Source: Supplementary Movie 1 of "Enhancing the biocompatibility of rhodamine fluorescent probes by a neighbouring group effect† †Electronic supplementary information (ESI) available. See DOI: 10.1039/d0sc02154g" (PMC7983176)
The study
The authors make fluorescent probes for live cells by joining rhodamine-type dyes to small molecules that bind tubulin, actin or DNA. They compare versions of each dye that differ only in the position of one chemical group (4', 5' or 6' isomers), and test them in cultured human cells.

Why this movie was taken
It is part of the tests of the actin probe by time-lapse imaging. Living fibroblasts (the paper uses human primary dermal fibroblasts) carry 100 nM 4-610CP-JAS, a far-red dye of the 4' type linked to a jasplakinolide-based actin-binding group. Yellow is a display colour and shows the probe; no other structure is labelled. The probe was not washed out before imaging. Single panel, Zeiss Airyscan microscope, 37 °C. The printed clock runs from 0 to 885 s over 60 frames, so about 15 s apart. Scale bar 10 µm. No drug treatment or wound is mentioned.

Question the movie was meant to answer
What does the probe's signal look like in living fibroblasts with the probe still in the medium, and what, if anything, changes in the signal and the cells over the recording?

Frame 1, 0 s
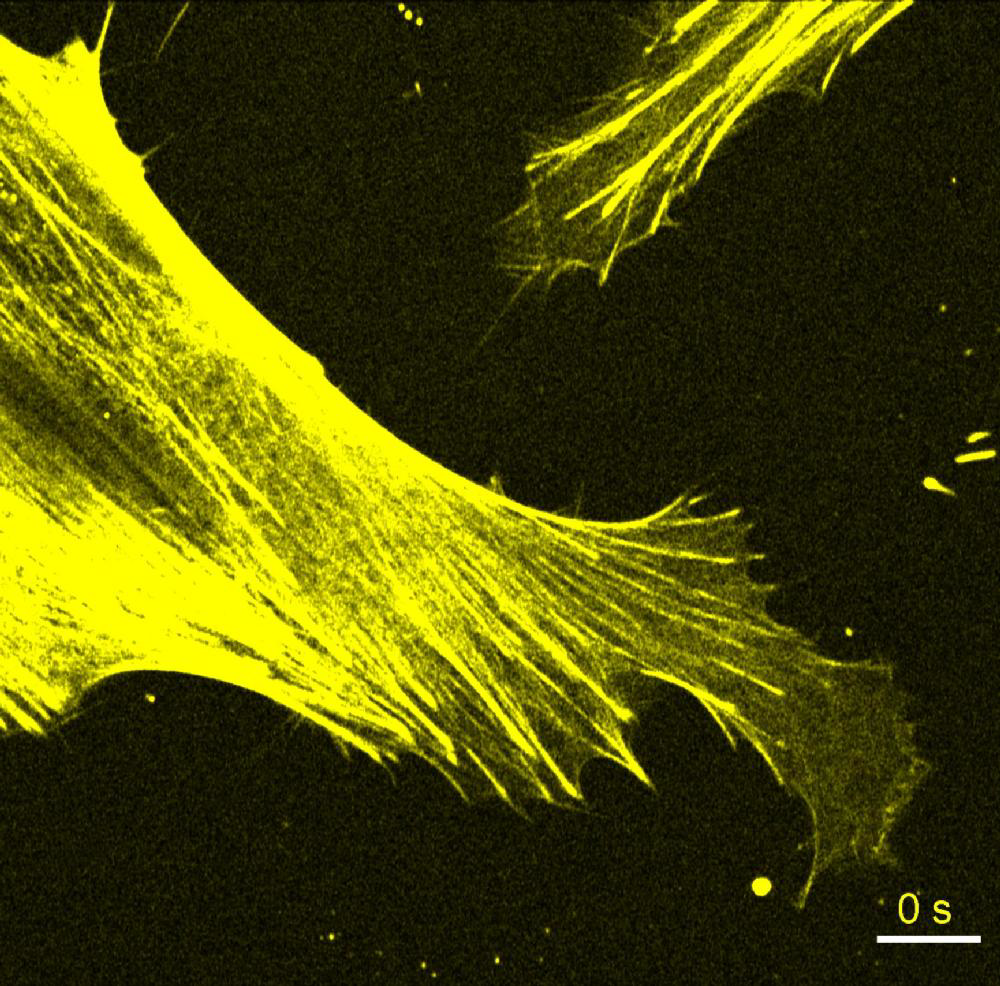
These fibroblasts are under tension and gripping the substrate, with most of their visible F-actin organised into stress fibres. In fibroblasts generally, such bundles are cross-linked actin filaments pulled by myosin II and anchored at focal adhesions, while branched actin assembling at the edge drives thin lamellipodia forward. Here the large cell's bundles run along its long axis and fan out to pointed tips at the margin, probably adhesion sites, though no adhesion protein is labelled. Smooth, inward-curving edges lined with dense actin span the gaps between anchors, as expected of contractile bundles under load. The far end is different: a thin, faintly labelled lobe with few bundles and a ragged rim, possibly a protrusion, though one frame cannot show whether it is advancing or withdrawing. A second fibroblast shows similar bundles ending near its tip.

The jasplakinolide group binds actin filaments, so the fibrous signal reports F-actin; the diffuse haze is less certain, because related rhodamine-jasplakinolide conjugates have been described for G-actin as well as F-actin (cited in PMC9998615). The medium is dark despite unwashed probe, consistent with a rhodamine that brightens once bound (PMC9998615); the thickest regions are saturated, so brightening there could be missed. Because jasplakinolide and its fluorescent derivatives can stabilise filaments (PMC12684325), the recording can test whether labelling keeps increasing and whether the edges still remodel.

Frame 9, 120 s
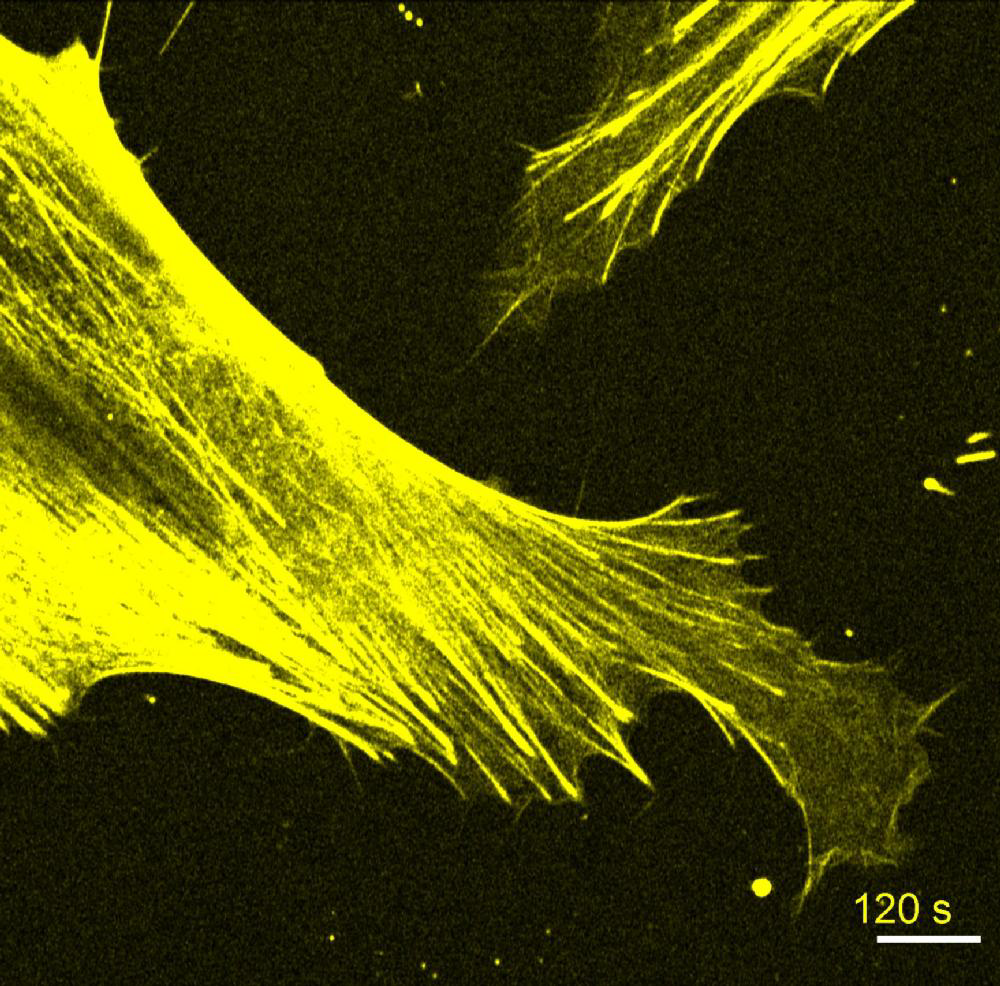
The fibroblasts are remodelling their thin actin edges while the stress fibres stay put, so within one cell type two actin populations turn over on different timescales. At the second fibroblast's tip, a faint veil of F-actin spreads a few micrometres past the stress-fibre ends, filling in beside a slender spike that was already there, and another veil appears along its flank. This is probably branched-actin lamellipodial growth, with the spike likely a filopodium or a retraction fibre. In the large cell, the far lobe reshapes its rim within 15–30 s, gathering into brighter folds and throwing out spikes, one of them 5–6 µm long by 120 s, yet most of the rim gains little ground. That resembles ruffling, where the edge assembles actin but fails to hold new adhesions, and leaves the lobe neither clearly advancing nor withdrawing.

The main bundles and concave edges barely move, consistent with stable anchorage. Labelling shows no steady rise outside saturated regions, and the bound probe has not frozen edge dynamics over two minutes.

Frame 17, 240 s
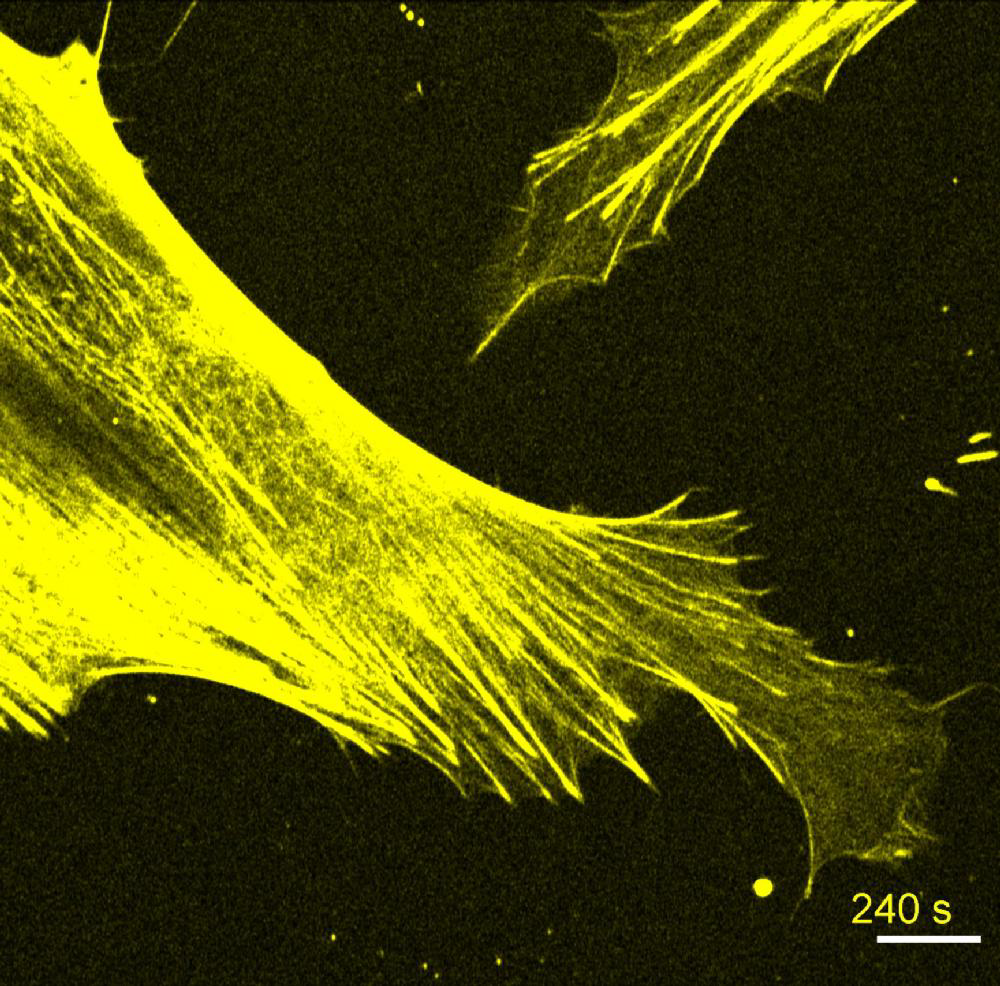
The second fibroblast is turning its exploratory edge into a load-bearing one. The veil on the inner side of its spike shrinks from about 135 s, leaving one or two fine spikes that linger from 150 to 210 s and are gone by 225 s; what remains is an inward-curving, actin-lined rim between the spike and the nearest stress-fibre end. Meanwhile the anchored spike brightens by about two-thirds and thickens while its tip holds its place. This suggests a filopodium or retraction fibre anchored at its tip, gathering filaments as myosin probably pulls the edge taut. A similar concave rim sharpens along the upper flank. The rest of the veil persists, so the tip has not retracted altogether.

The large cell's far lobe gains about 1–2 µm on its outer side, slightly more than before. It still folds actin into short ruffles, and one rim spike lengthens and bends, apparently not held straight by tension.

Main stress fibres again hold position, but an isolated bundle in the lamella behind the lobe loses about half its contrast, so not every bundle is stable. The lobe's interior is slightly brighter than at the start while the thicker lamella is not, so any gain in label is local.

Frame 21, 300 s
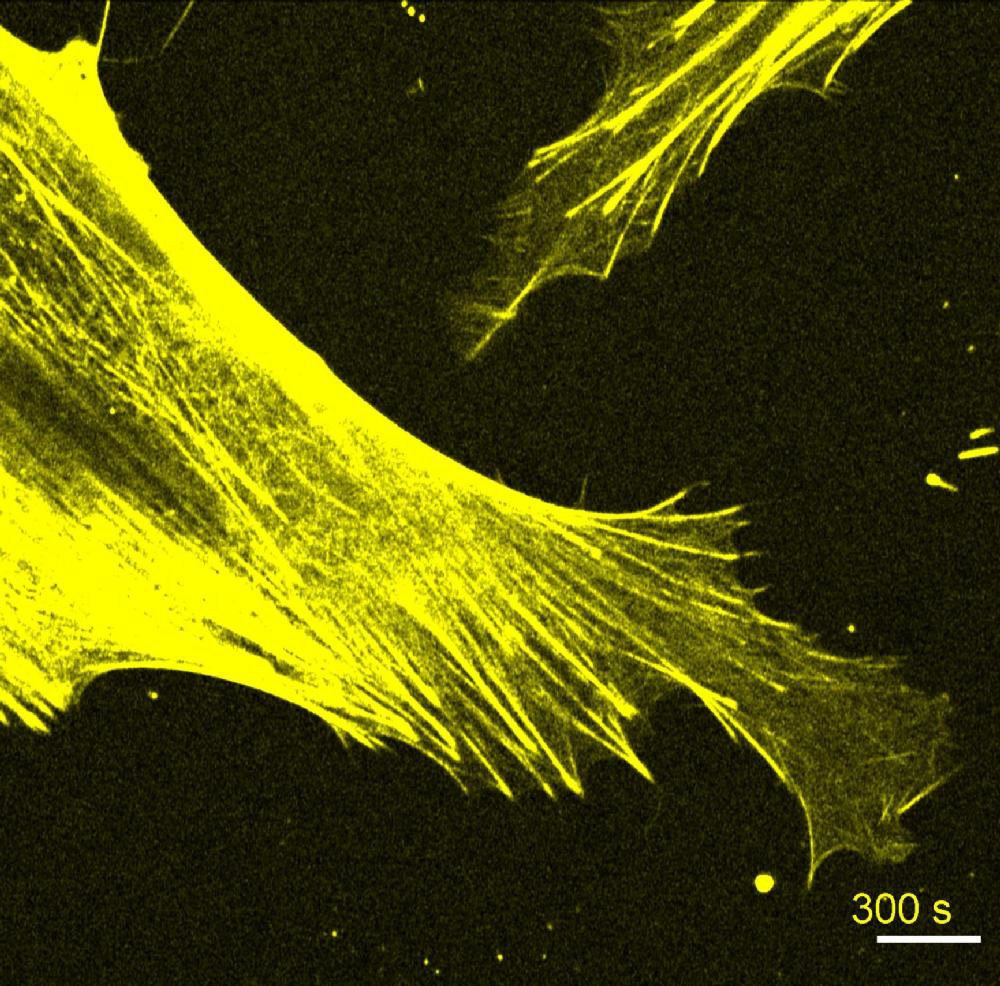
The second fibroblast resumes exploring on one side of its tip while the other side stays taut. A short branch leaves the side of the anchored spike by about 270 s, and by 300 s it has opened into a faint fan of F-actin bearing fine spikes, a few micrometres across. Fine spikes also appear along the adjoining flank. Arp2/3-driven assembly could produce such a fan, with the spike's existing adhesion giving it a foothold, though neither is labelled. The spike's tip holds its place and the inward-curving rim opposite persists, so the switch to a load-bearing edge was local.

The large cell's far lobe loses its long bent spike, which shortens from about 270 s and is gone by 300 s. Nearby actin folds are replaced by a straighter spike, while the outer rim gains at most about 1 µm. A slender, probably filopodial spike also grows from the taut concave edge.

The main stress fibres and overall labelling are unchanged, so bound probe still permits edge turnover at five minutes.

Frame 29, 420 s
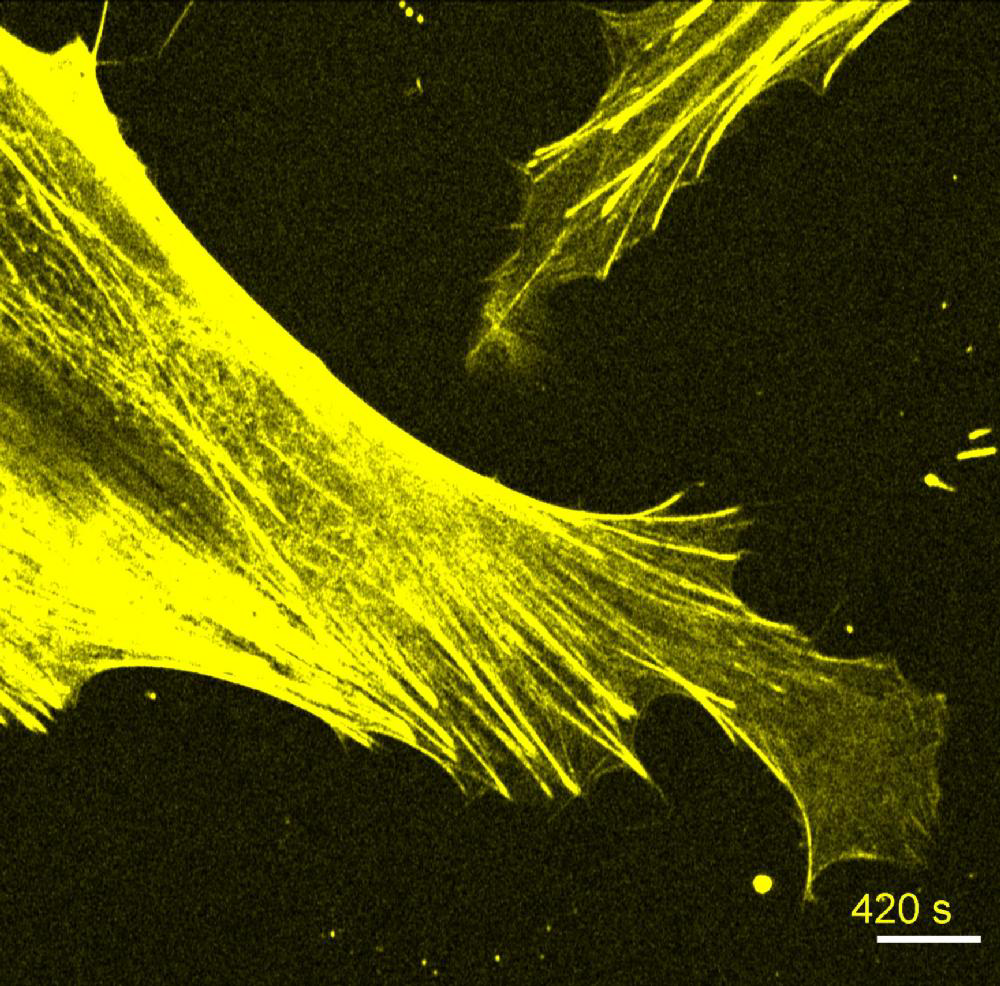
The second fibroblast moves its exploratory edge across the anchored spike. By about 330–345 s a faint, finely spiked veil of F-actin begins to fill the formerly taut gap on the opposite side, while the old fan is still fading; by 360 s that fan and the flank spikes are gone, leaving a smoother, inward-curving outer flank. From 375 s the new growth concentrates beside the spike's end, spreading a few micrometres as a fan by 420 s, with fine F-actin bundles bridging the gap behind it. The spike's tip stays put, so it probably serves as a foothold for short-lived lamellipodia. Local shifts in Rac–Arp2/3 activity could cause the switch, but neither is labelled. The new fan's blur may mean it is lifted off the substrate.

The large cell's far lobe extends its straight spike to about 12 µm by 315 s, then loses it by about 345–360 s. It draws in its lower outer corner by 360–375 s, then refills it, ending with a smoother rim. The spike on the long taut edge withdraws, favouring a filopodium over a lasting tether.

Main stress fibres hold. The lobe's interior is now about a third brighter than at the start, while the large cell's thicker lamella is not, suggesting local F-actin gain or sheet thickening rather than probe loading everywhere. Edge actin still disassembles and regrows at seven minutes.

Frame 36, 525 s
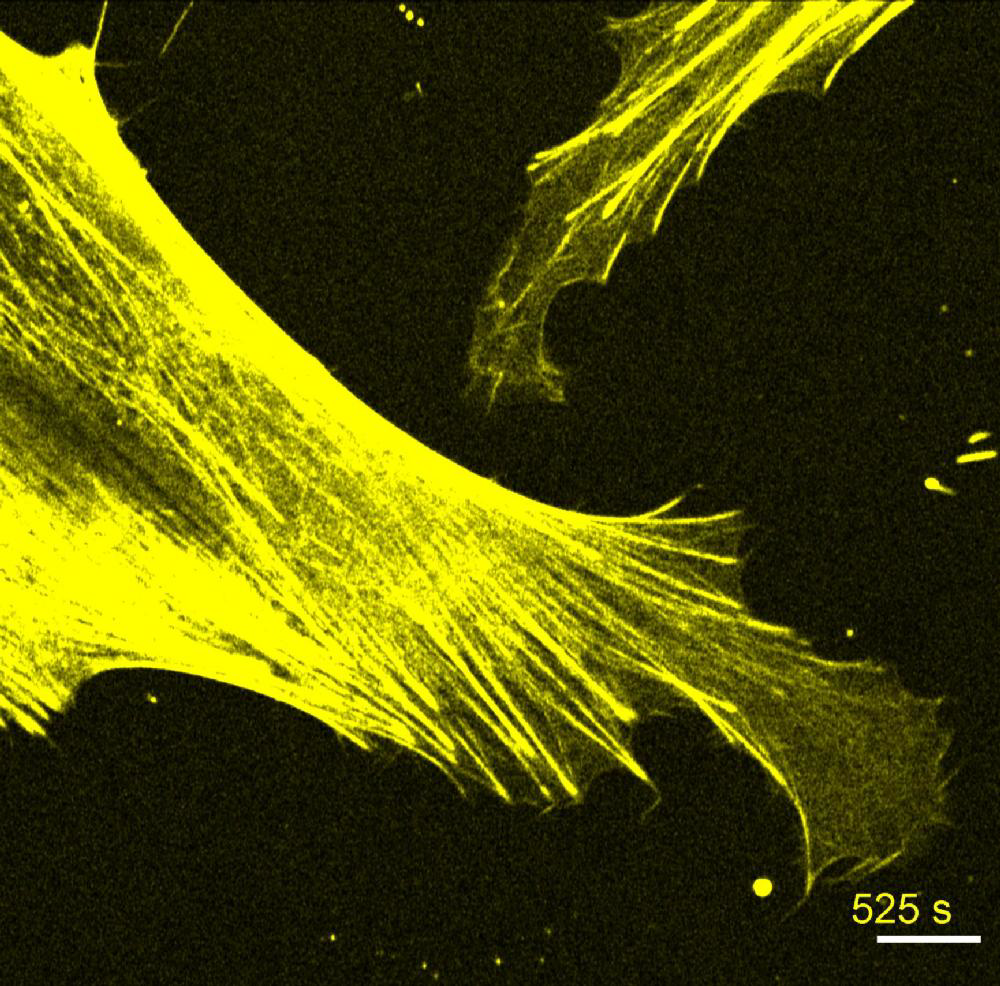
The second fibroblast turns its exploratory fan into a longer, more structured tip and dismantles the outer part of the bundle it grew around. The fan spreads until about 450 s, and by 480–510 s spikes of bundled F-actin radiate through it. Its flank then draws into a smooth concave rim between an outer corner and the nearest stress-fibre end, leaving the front roughly 3 µm ahead. Filaments probably bundle in the fan and the corners attach, so myosin can pull the rim taut, although neither adhesions nor myosin are labelled. Meanwhile the outer 6 µm or so of the anchored spike dissolves into short, faint segments from about 495 s, while its inner part persists as a bundle running out from the stress fibres. The foothold at its tip was therefore temporary, but the shaft behind it was kept.

The large cell's far lobe first straightens its lower rim, then throws out spikes there from about 480 s. Its outer edge gains 1 µm at most.

Main stress fibres hold position, and the lobe's interior stays about a third brighter than at the start without rising further. Even a probe-labelled bundle can still come apart, so binding has not locked all actin bundles in place.

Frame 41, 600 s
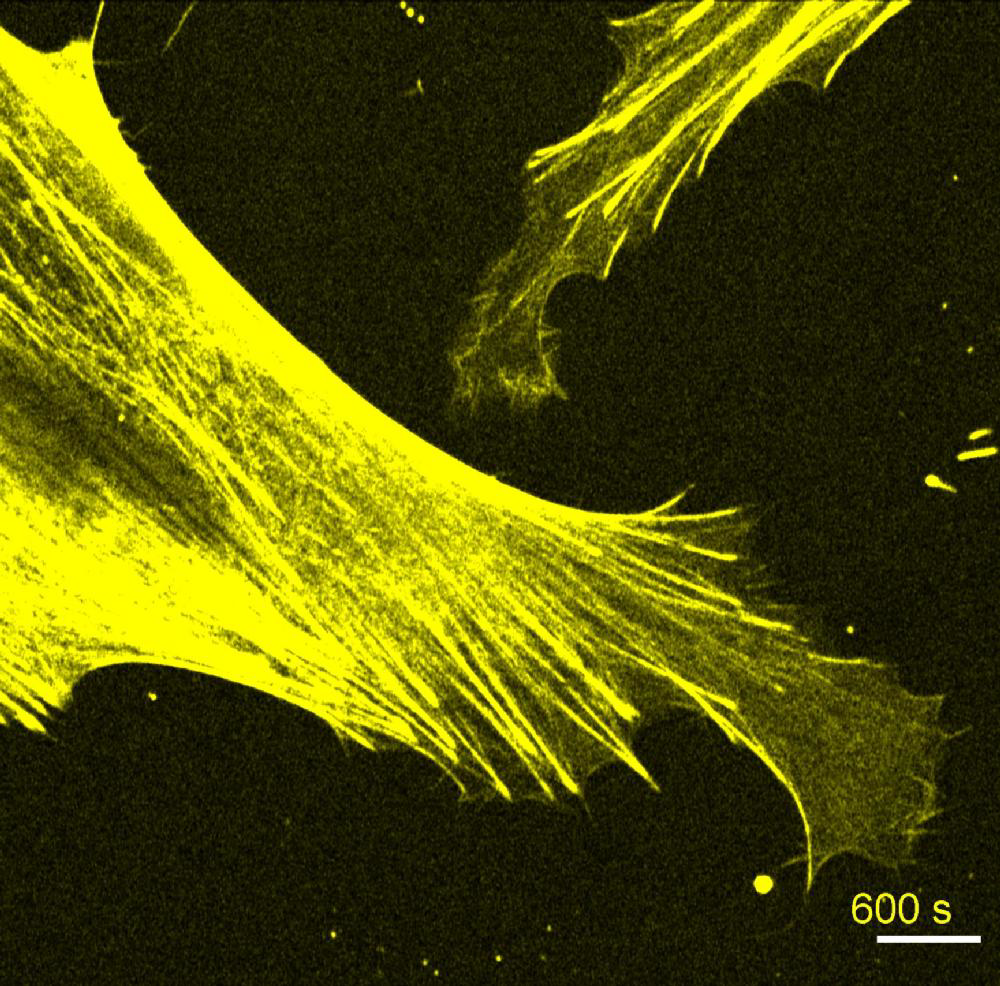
The second fibroblast now broadens its tip more than it advances it. By 570 s the outer flank has spread about 2 µm sideways, with a slender diagonal F-actin bundle, apparently continuing from the surviving shaft of the old spike, running toward the new corner and faint, blurred spikes fringing the front. By 600 s that fringe has partly drawn back, so forward gain is small. The concave inner flank and its corner hold, fitting my guess that the corner has attached, though small spikes now grow from that rim.

The large cell opens new protrusions closer to its stress fibres: a thin, spiky F-actin veil pushes 1–2 µm beyond the fibre ends that fan out above the far lobe, filling a previously concave gap. Meanwhile, the lobe draws in its lower outer rim, leaving a shallow arc and trailing spikes. Local contraction or adhesion loss could explain this; neither is labelled. A curled spike beyond one stress-fibre end shortens from about 570 s and is gone by 600 s.

Main stress fibres and labelling change little over this interval; edges still extend and withdraw at ten minutes with probe bound.

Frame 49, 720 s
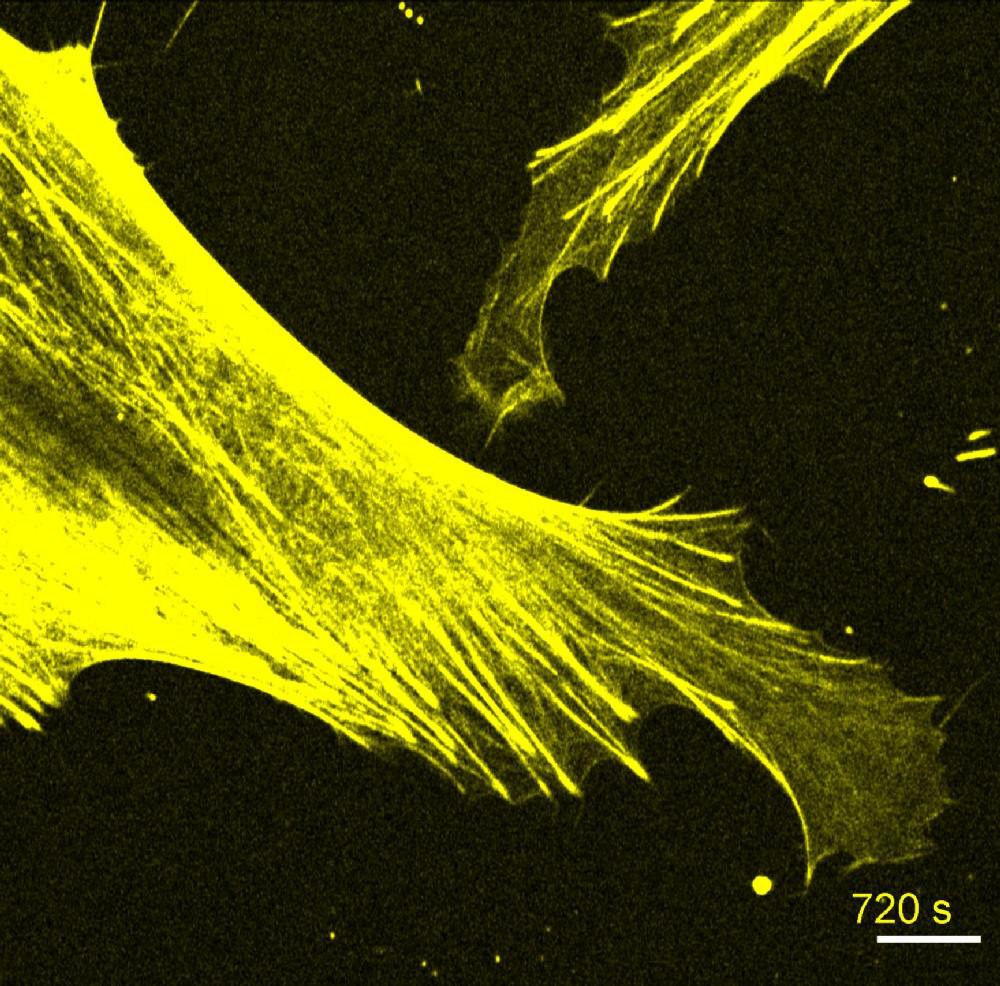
The second fibroblast withdraws its thin fringe and gathers the F-actin into bundles. By 645 s the front has drawn into a bright band between its two corners; short spikes reappear there, and by about 705 s one stout spike reaches some 3 µm ahead, toward the large cell but not touching it. The inner flank's spikes vanish, leaving a smooth, bundle-lined concave rim. Myosin contraction with filament cross-linking could compact the fringe this way, and the spike may be a filopodium or a folded ruffle.

The large cell also tightens a recent protrusion: its upper veil draws back by about 660–675 s, leaving a concave rim between stress-fibre tips. Its far lobe refills part of its lower rim and projects a long, fine outer spike, with little net advance. A slender spike regrows from the long taut edge from about 690 s.

One isolated stress-fibre tip recedes about 1 µm, perhaps through adhesion sliding or partial disassembly, though most fibres hold position. The lobe's interior is now nearly half again as bright as at the start, while the large cell's central actin mesh has not brightened, so the gain is local rather than cell-wide.

